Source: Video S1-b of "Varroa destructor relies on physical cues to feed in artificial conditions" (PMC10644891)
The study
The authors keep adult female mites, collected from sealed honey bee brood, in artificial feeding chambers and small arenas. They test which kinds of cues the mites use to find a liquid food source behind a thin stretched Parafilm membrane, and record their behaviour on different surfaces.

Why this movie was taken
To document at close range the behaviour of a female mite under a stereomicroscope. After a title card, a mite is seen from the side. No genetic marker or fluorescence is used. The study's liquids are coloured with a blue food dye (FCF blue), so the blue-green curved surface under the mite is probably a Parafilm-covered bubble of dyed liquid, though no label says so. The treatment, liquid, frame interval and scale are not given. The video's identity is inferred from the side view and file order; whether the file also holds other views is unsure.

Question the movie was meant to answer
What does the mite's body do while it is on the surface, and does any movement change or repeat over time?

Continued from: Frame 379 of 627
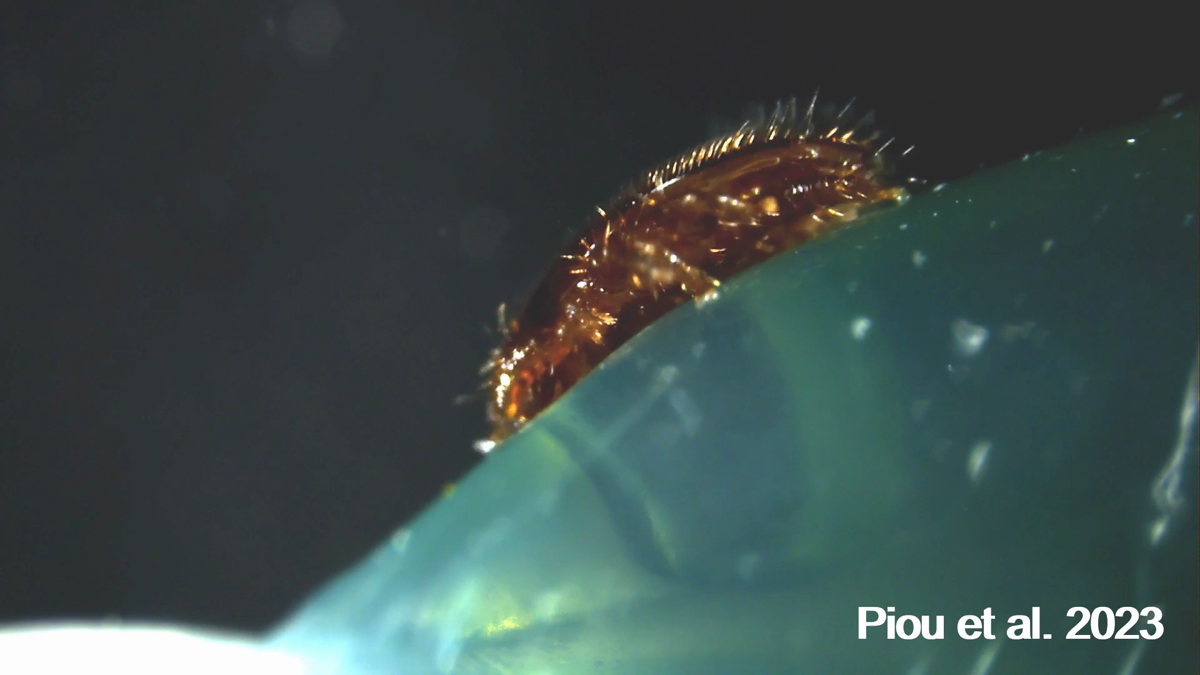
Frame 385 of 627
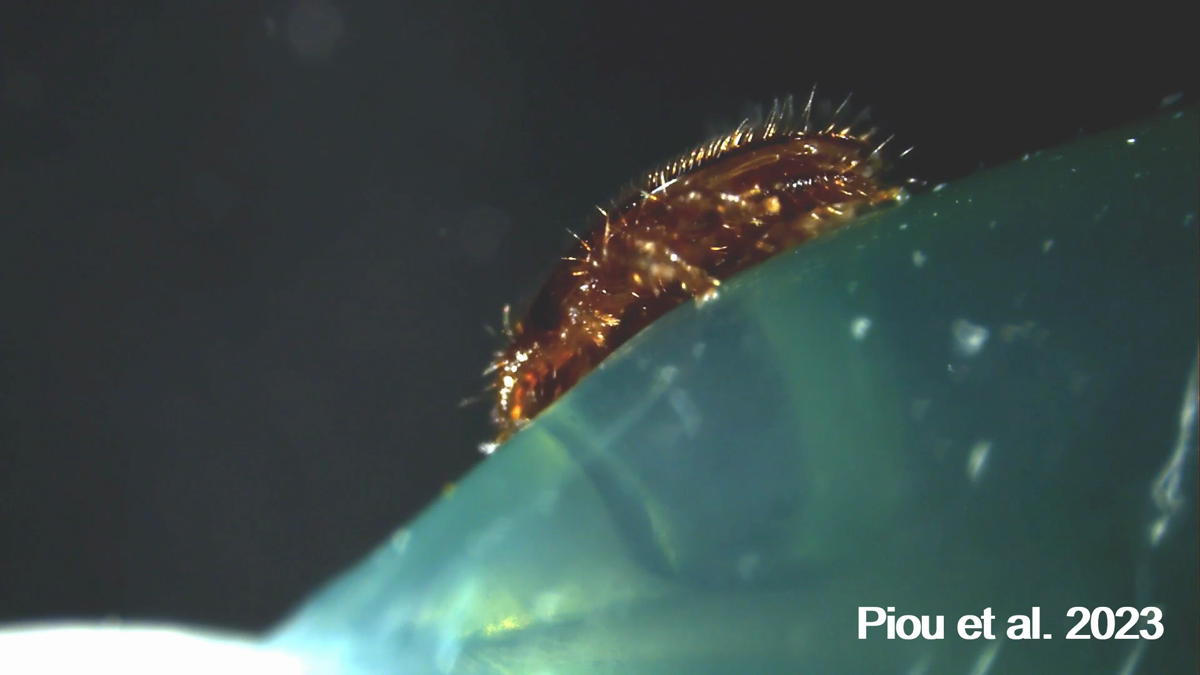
The mite holds the lowered posture. After the first two frames the rear of her shield eases back from its deepest point, by nearly half, then stays low and almost still, with no release by the current frame. Her hind foot and mid-body foot stay planted. Her front end slips slightly back from its forward shift as the rear eases.

A fast drop, a small overshoot and then a steady hold suggest muscles that stay contracted against the stretch of the flexible cuticle and the pressure of body fluid, not a single twitch that recoils at once. Which muscles hold is open: dorsoventral muscles of the rear body or flexors of the hind legs would both keep the shield down. The matched easing of front and rear suits a body tilting slightly over its legs, although fluid moving along the body could look similar.

The pair of drops before this one was also held before it was released, so lowering and holding may be a normal part of the movement. Nothing here reports sucking.

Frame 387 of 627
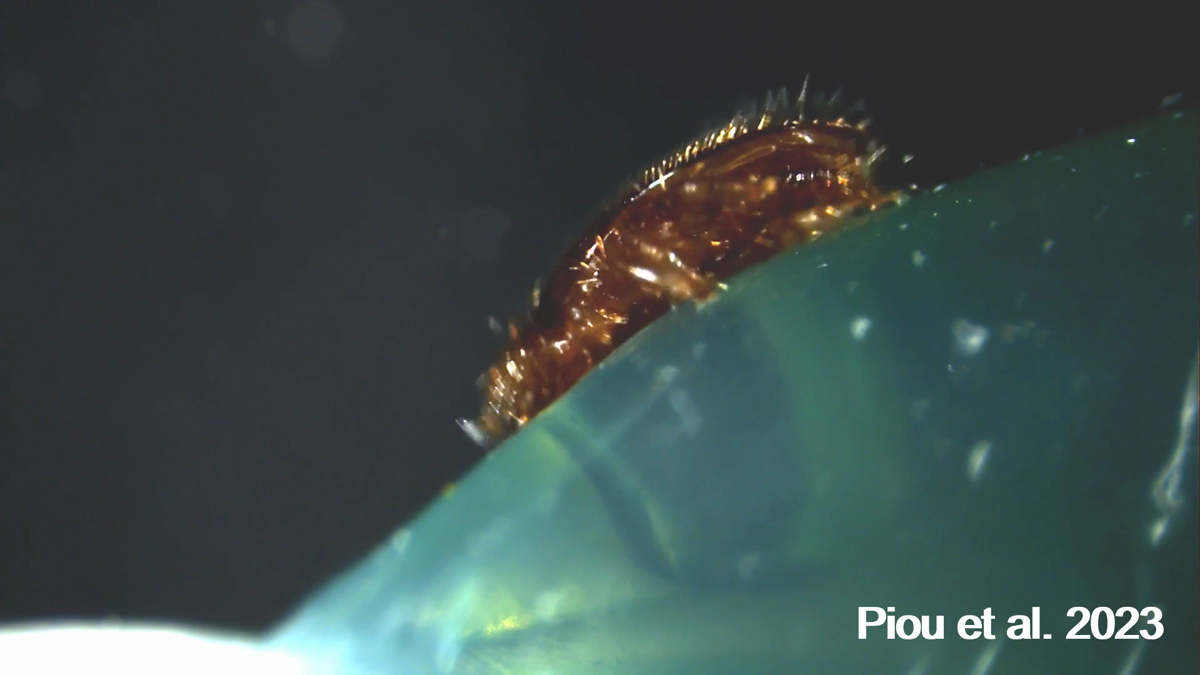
The mite now releases the drop in one fast stroke: within two frames the rear of her shield springs back to its resting level, and its crest goes slightly above it, while her front leg swings free. The upper rear flank lifts even further, yet the mid-body leg joints and their bristles drop toward the membrane. The shield and the leg joints therefore move in opposite directions, as in the earlier release. Legs straightening over planted feet would do this, because a bent joint sinks as the body is pushed up. Dorsoventral muscles relaxing while the cuticle unfolds could add to the lift, but her belly is hidden.

The front pad leaves the film and moves forward and up, its leg bristles smeared by the speed. The mid-body foot blurs and the hind foot is close to its place, so this is no full step. The cause of the front leg's extension is open: fluid pressure or a local leg movement would both fit.

This drop lasted about eight frames before the release, and the second of the earlier pair about six. The releases are about 64 frames apart.

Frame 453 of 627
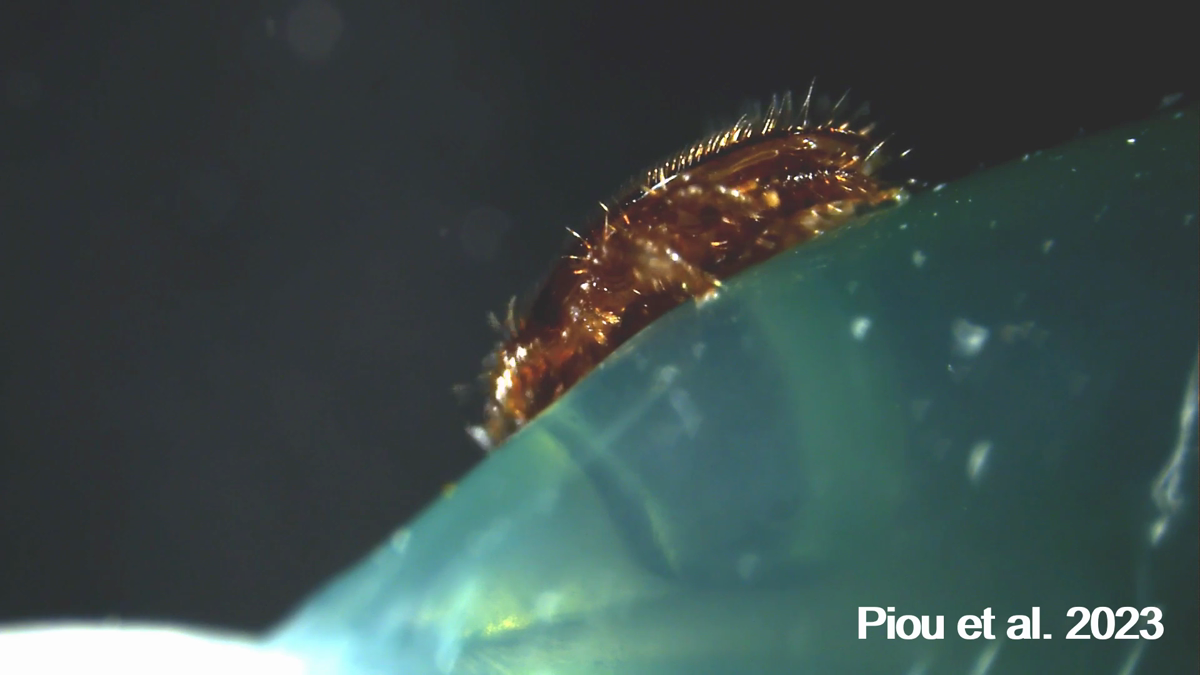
The mite returns to her braced posture within about eleven frames, then holds it for most of the interval before her front leg moves again. Her shield sinks slightly from its raised position while the mid-body leg joints rise, so the opposed movements of shield and legs both reverse. The legs probably bend back to their resting posture as the burst of muscle activity ends; dorsoventral muscles regaining tone could contribute. The front pad lands close to its earlier contact, and the mid-body foot and hind foot keep their grip through the hold.

At the end, the front pad lifts forward and up and the leg's bristles smear, while the shield and rear gap stay unchanged. This resembles the movement just before the first drop, but a front-leg movement has also occurred without a visible body stroke.

The two releases were about 64 frames apart, and this leg movement comes about 66 frames after the second. A body stroke now would support a slow rhythm; two cycles alone cannot. Feeding remains untested.

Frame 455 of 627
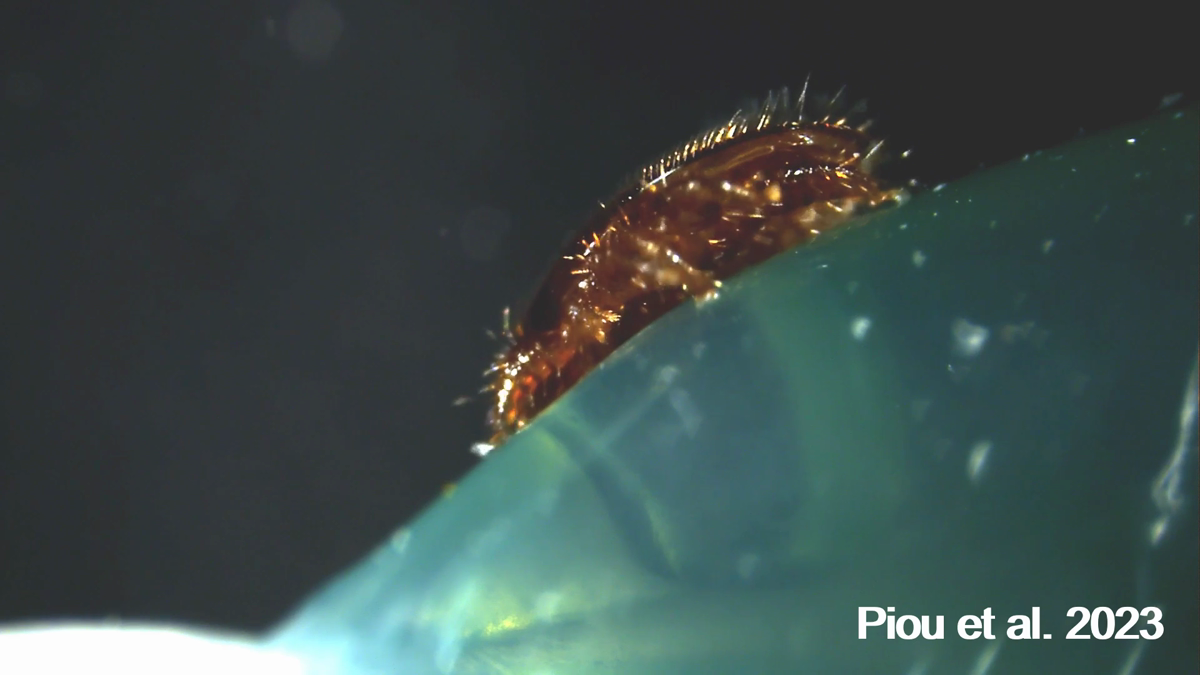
The mite does make another body stroke, but upward: her dorsal shield lifts from the membrane within two frames as her front leg comes down. The rear and middle of the shield rise and shift slightly forward, with the upper rear flank moving too, while the mid-body foot and hind foot stay planted. The long bristles on the mid-body leg tilt down, now lying against the shield instead of projecting past it, and the leg's joints sink a little.

This looks like the two earlier releases, except that she was not lowered beforehand. It is smaller, and it starts from the resting posture and carries the shield above it. Mid-body and hind legs straightening over fixed feet would push her up in this way. Relaxing dorsoventral muscles could also do so, but with no squeeze just before there was little to release. The front pad returns to the film close to its earlier contact, so the leg swing was again coupled to a body stroke.

The upward strokes now come about 64 and 68 frames apart. That hints at a slow, fairly even cycle, but there are only three; feeding remains untested.

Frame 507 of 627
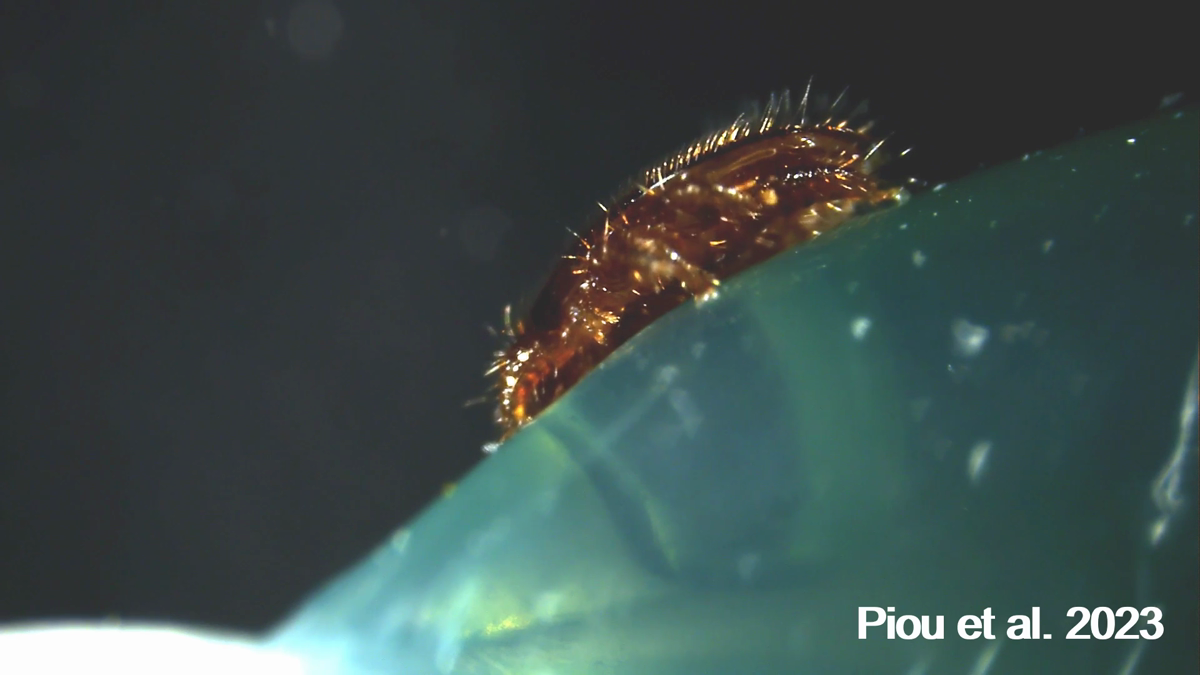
The mite partly reverses the upward stroke within nine frames, then braces again with no obvious further stroke. Her rear shield settles toward the membrane but stays a little above its level before the stroke, as the mid-body leg joints rise and the leg's long bristles again project past the shield. Her mid-body foot and hind foot stay planted, while the front pad ends slightly closer to her body. The legs probably bend back toward their resting posture; dorsoventral muscles regaining tone could also lower the shield.

This recovery matches the ones after the two earlier upward strokes, when shield and leg joints also moved in opposite directions and then swapped back. The same brief coordinated movement has therefore probably happened three times, twice as the release of a held drop and once from rest. The drop is thus not needed to start it.

Short strokes separated by long holds still describe her best. No dye is visible in her body, and sucking remains untested.

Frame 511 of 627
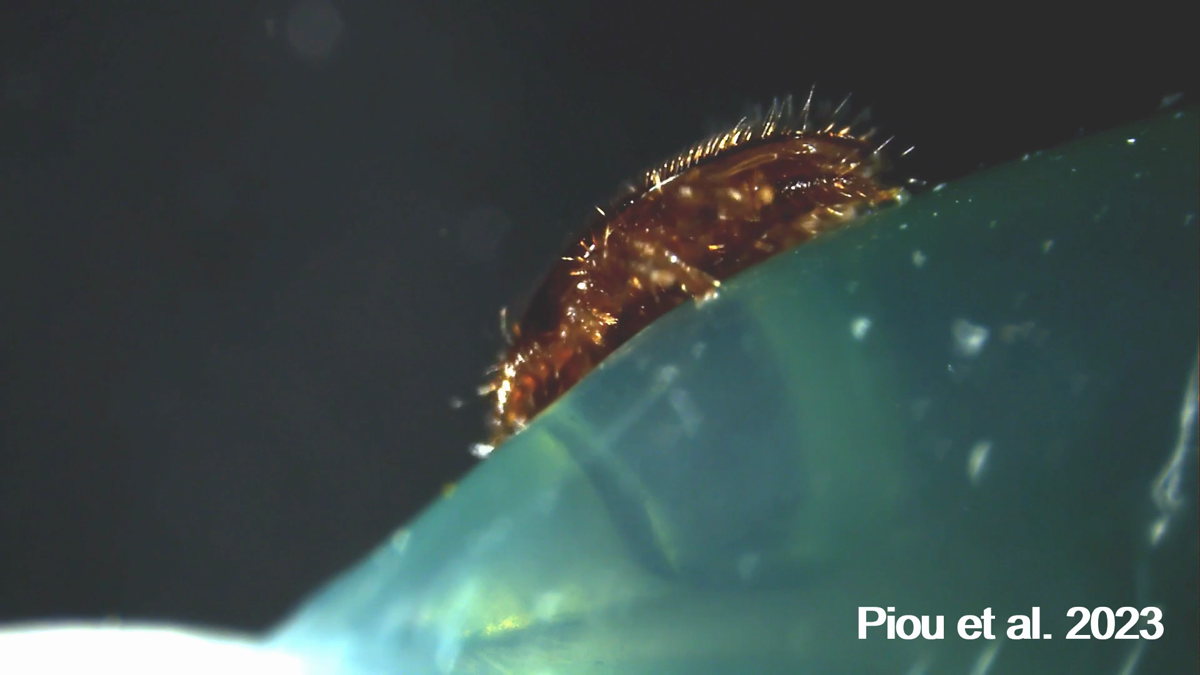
The mite ends another long pause with a new rear-centred drop, the fourth so far. Within two frames the rear of her dorsal shield sinks toward the membrane by about a tenth of her height, and it is still lowered in the current frame. The middle of the shield goes down less, so the shield tilts. The mid-body foot and hind foot stay planted. Her front end and its pad shift forward at the same time, as in the drop near frame 379, so she may be leaning over her legs, although body fluid displaced from the rear could also do this.

The mid-body leg joints and bristles also move down, smearing briefly. In the upward strokes they moved opposite to the shield, whereas here both go the same way. A leg bending down together with the body would do this, so leg flexion probably contributes, with dorsoventral muscles as a possible partner.

This drop begins about 130 frames after the previous one, while the earlier gaps were about 16 and 62. The drops recur at very uneven intervals, and feeding remains untested.

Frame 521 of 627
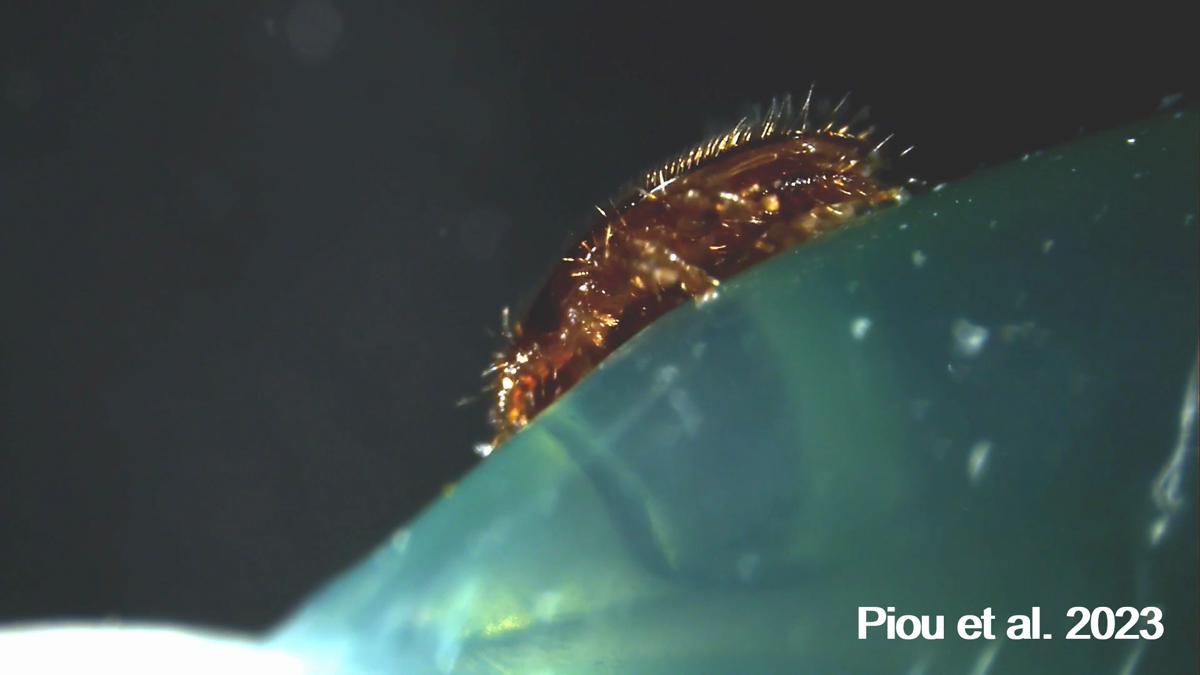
The mite stays lowered after this fourth drop. The crest of her shield keeps its position, while the lower rear margin creeps back up by about a third of its fall. She does not spring back as quickly as after the third drop, which was released in about eight frames; she has now held this posture for about twelve, so the length of the hold varies.

While the shield holds, pale spots on her upper rear flank sink slowly toward the membrane and shift backward. They look like the upper segments of a folded hind leg, because they move separately from the shield. The leg is probably bending slowly into its resting fold while the body stays down. Soft cuticle folding as body fluid redistributes would look much the same. Small highlights at the front shift too, but the front pad and mid-body foot stay anchored, so she is not stepping.

This fast drop followed by a hold fits a variable postural contraction better than a regular pump. Her mouthparts remain hidden, and no dye is visible in her body.

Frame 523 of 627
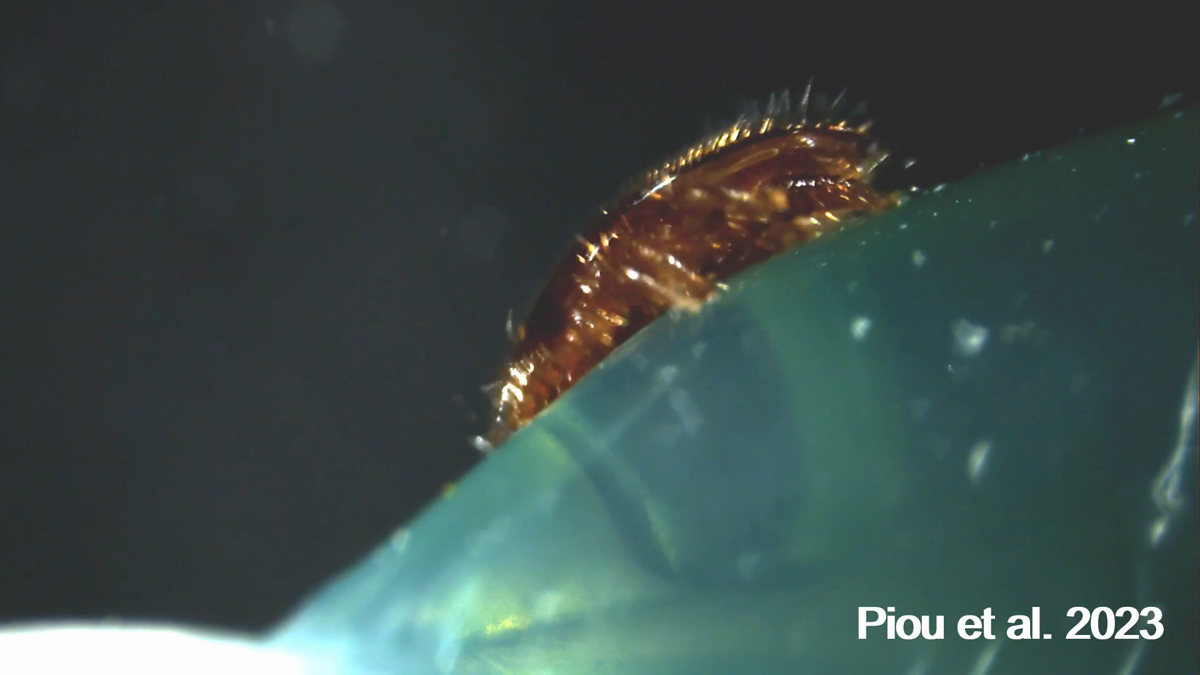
The mite releases the drop with a rapid upward stroke: within two frames the rear crest of her shield rises while the mid-body leg joints fall, bringing their long bristles back against the shield. Legs straightening over planted feet would lift the body and lower their own joints in just this way; relaxing dorsoventral muscles and recoiling cuticle could add to it. Her hind foot and front pad stay close to their places, but the mid-body foot smears, so it may slip slightly. Her front end draws back, as in the release near frame 323.

This stroke comes roughly 14 frames after the drop. Every lowered posture so far has ended in such a release, after a hold of about 6 to 14 frames.

The upward strokes come about 64, 68 and 68 frames apart (near 323, 387, 455 and 523). They are far more evenly spaced than the drops, pointing to a slow repeated motor pattern, possibly the authors' "pulsating", though these few cycles do not link it to sucking.

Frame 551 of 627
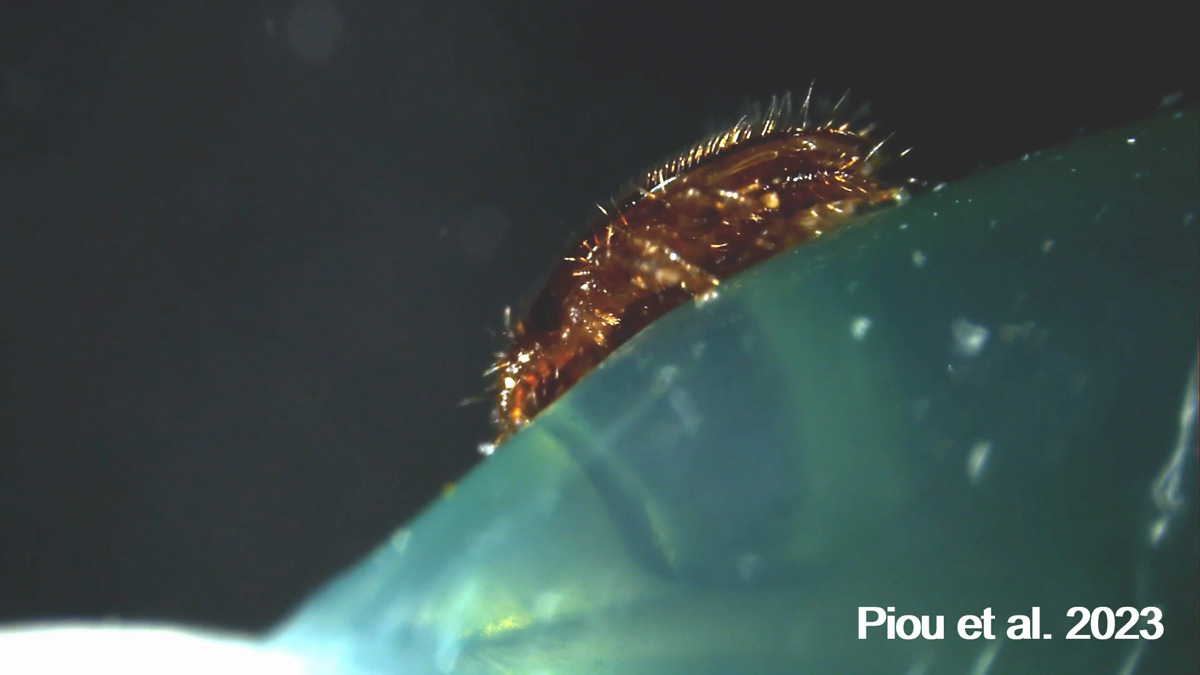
The mite recovers from the upward stroke within about ten frames, then braces again without another visible stroke. Her shield settles toward the membrane while the mid-body leg joints rise, and their long bristles again project past the shield. The earlier upward strokes ended the same way, so lift and recovery probably belong to one brief motor act, in which the legs straighten and then bend back to their resting posture. Dorsoventral muscles regaining tone could contribute to the sinking.

Her mid-body foot comes back into focus at nearly the same contact, so the slip I suspected was at most momentary. The front pad becomes hard to see during the recovery, then is back on the film within a few frames, probably a quick re-grip. The shield makes a small extra downward step as the pad returns, so the two may be linked.

This quiet hold fits the slow pattern, which predicts the next upward stroke near frame 591. Feeding remains untested: her mouthparts are hidden and no dye shows in her body.

